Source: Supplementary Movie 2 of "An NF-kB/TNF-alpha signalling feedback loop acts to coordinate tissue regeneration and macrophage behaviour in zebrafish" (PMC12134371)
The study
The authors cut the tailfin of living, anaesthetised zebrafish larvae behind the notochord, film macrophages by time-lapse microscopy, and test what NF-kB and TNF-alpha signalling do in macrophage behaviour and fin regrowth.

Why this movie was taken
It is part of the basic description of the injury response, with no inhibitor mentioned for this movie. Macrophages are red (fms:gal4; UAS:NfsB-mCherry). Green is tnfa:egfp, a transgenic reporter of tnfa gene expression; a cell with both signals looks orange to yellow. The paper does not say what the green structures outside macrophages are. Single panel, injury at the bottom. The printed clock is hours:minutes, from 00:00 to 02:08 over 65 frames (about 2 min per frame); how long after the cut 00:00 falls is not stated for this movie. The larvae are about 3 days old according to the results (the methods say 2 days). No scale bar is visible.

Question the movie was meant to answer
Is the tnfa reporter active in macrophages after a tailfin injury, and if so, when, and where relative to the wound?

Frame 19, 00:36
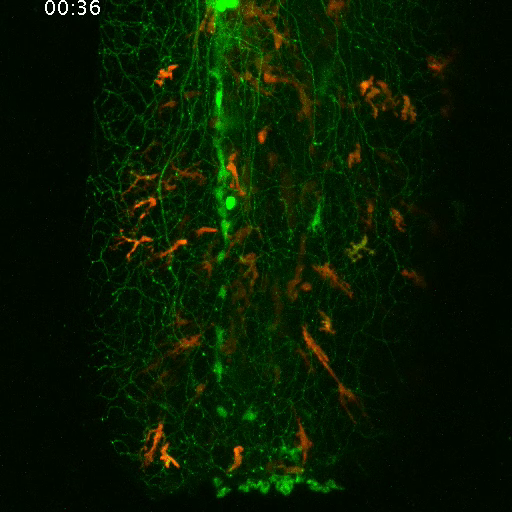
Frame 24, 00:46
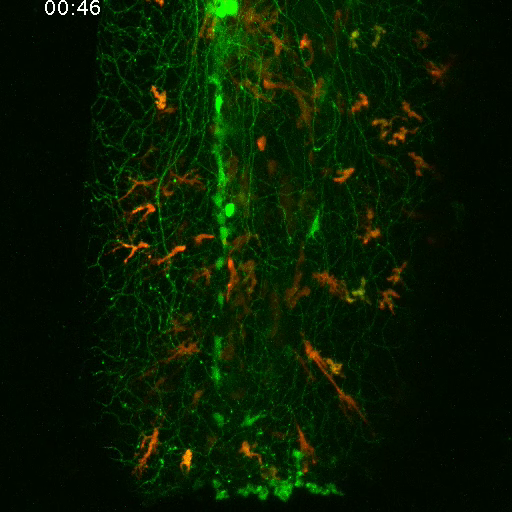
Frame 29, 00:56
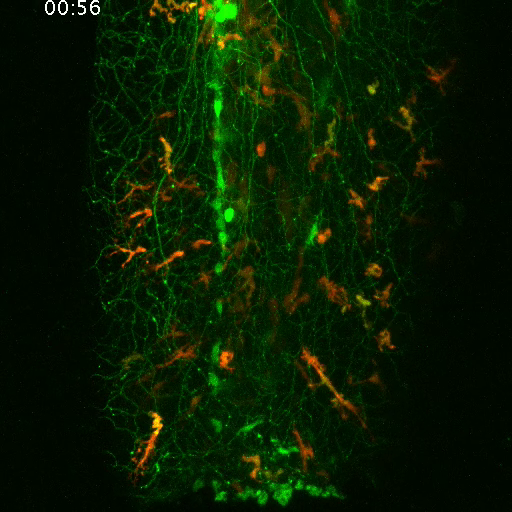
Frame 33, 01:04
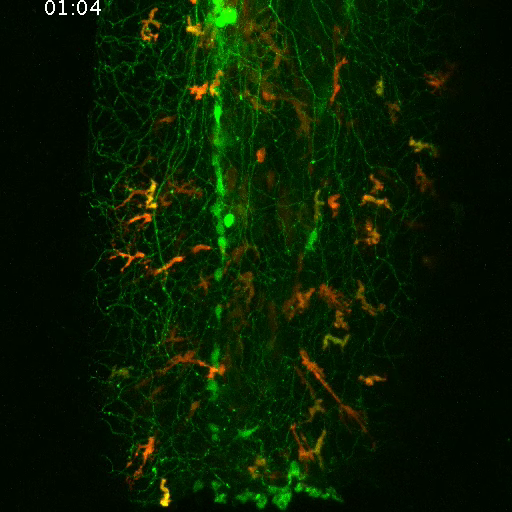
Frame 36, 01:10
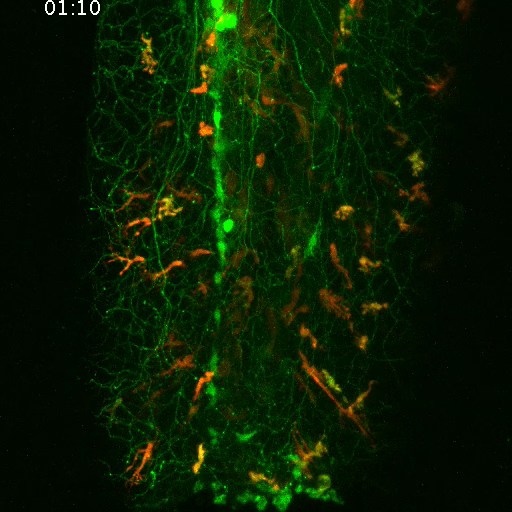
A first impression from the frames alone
One macrophage switches on tnfa:egfp far from the wound without touching it. A macrophage enters from the trunk side at 00:32 with reporter near the stationary-cell level (about 0.3 of its mCherry signal). It rises to 0.5 by 00:56 and 0.7 by 01:16, and exceeds mCherry by 02:08. mCherry does not rise with it and branched neighbours stay flat, so focus or exposure cannot explain the gain. The cell never reaches the cut in view. This argues for a diffusing, systemic or delayed cue rather than wound contact. EGFP lag means it may have been triggered in the trunk before entry.

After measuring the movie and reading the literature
Macrophage turns on alarm gene before reaching wound
In one cut zebrafish tail, one closely checked crawling immune cell (and probably a second) steadily brightened for a reporter of the inflammatory gene tnfa while still far from the cut, so touching the wound in view is not needed for the rise; what triggers it is untested, and already-activated cells arriving at wounds have been reported before.

The observation holds for the one cell named. A macrophage enters from the trunk side at about 00:28, wanders through the fin fold, visits the midline and then heads toward the cut. Its EGFP rises from 45 to 185 grey levels while mCherry stays at 146 to 143, so the ratio climbs from 0.31 to 1.29. At half-way (0.5) it is about two-thirds of the visible fin from the rim. The doubtful passage is frames 41-45, where it crosses green midline tissue and touches another macrophage; but the ratio had already reached 0.79 before that, and split channels show one bright-green and one dim-green cell on both sides.

Bright branched cells stay near 0.22-0.35; two dim stationary cells drift to 0.52-0.55. So a small shared rise or overlap exists, but it is far below the named cell's gain, and background is flat.

How general is it? A second far cell probably does the same (0.32 to 0.78), though it touches neighbours, and a third is already yellow in frame 1. Of 31 rough automatic tracks that stayed in the upper fin, 5 rose past 0.6 and 20 ended at 0.45 or below. So this concerns a minority of far travellers in one larva. None of three other movies shows a far cell switching on: S3 has 2-3 far cells already green on entry, S4 only a shared drift, S1 another reporter.

What is seen: wound contact in view is not needed while the reporter rises. What is untested: the trigger. The lag between promoter and fluorescent protein suggests it came near or before the start of the film, when the cell was in the trunk, so a cue diffusing through the fin is not favoured, but it is not excluded. Nor is a trigger unrelated to the cut, because no uninjured tnfa movie exists; the authors state that uninjured macrophages lack tnfa and intact fins were negative in an independent line, yet Table S5 lists positive macrophages at t=0. More positives near the wound late on fit both activation in transit and activation at the wound.

The source paper says expression starts as cells respond and are recruited, but counts only at the wound. PMC4521581 reported in 2015 that already activated macrophages arrive at the wound. What is left as new is a clean single-cell ramp far from the cut: a modest new example of a known behaviour.

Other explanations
1. A wound cue diffusing through the fin, sensed where the cell is (about 15%). For: rise away from the cut; more positives near the wound late on. Against: reporter lag puts the trigger outside the view; most far travellers stay dim (20 of 31 tracks). The flat branched cells do not decide it: the fms driver also labels pigment cells (established knowledge), so they may not be macrophages.
2. Activation unrelated to the wound: imaging light, mounting, trunk or neuromast stimulus, background patrolling (about 13%). For: no uninjured tnfa movie; Table S5 lists 1 positive macrophage at t=0 in each of 5 controls, whereas Fig. 1J has none. Against: the authors state no tnfa in macrophages of uninjured animals; intact fins negative in PMC4521581; most S3 cells stay at about 0.00-0.06 under imaging, though under an inhibitor and other display settings.
3. Wound visit before the recording (about 4%). Against: enters from the trunk side; no similar cell leaves upward in the upper field in frames 1-14. Earlier times are unseen.
4. Artefact: swap at frames 41-45, overlap, depth, bleaching, display (about 3%). Against: the ratio had already risen 0.31 -> 0.79 by frame 40, before the crossing; checks.

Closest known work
Nearest: PMC4521581 (opened), same type of reporter and cut, 3 dpf; macrophages start to express eGFP from 3 hpA and 'from 5 hpA already activated macrophages, that is, expressing tnfa arrived at the wound' (Video 1). Same: activation before arrival. Left as new: a quantified ramp in one cell, with mCherry as internal control, far from the cut. Others opened: PMC8032883 films tnfa activation from 1.5 hpA and counts within 270 um of the edge; no onset distance in passages read. PMC6550045 percentages at the wounded area at 2 and 4 hpa; migration and activation separable. PMC6776637 tnfa:GFP at 16 h, hypoxia/COX can induce it. PMC8871371 wound-region macrophages. PMC12134371 is the source.

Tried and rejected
Automatic tracking of the named cell failed (from frame 28) and was replaced by hand positions. Whole-field drift correlation gave unusable jumps. Automatic linking of all motile cells swaps identities, including the named cell's own link, so it gives only rough counts. Object counts by position repeat cells and include wound debris. The first version of this report said stationary cells stay at 0.2-0.35 in every window; that was too strong (two dim ones reach 0.52-0.55) and is corrected. No micron scale assigned.

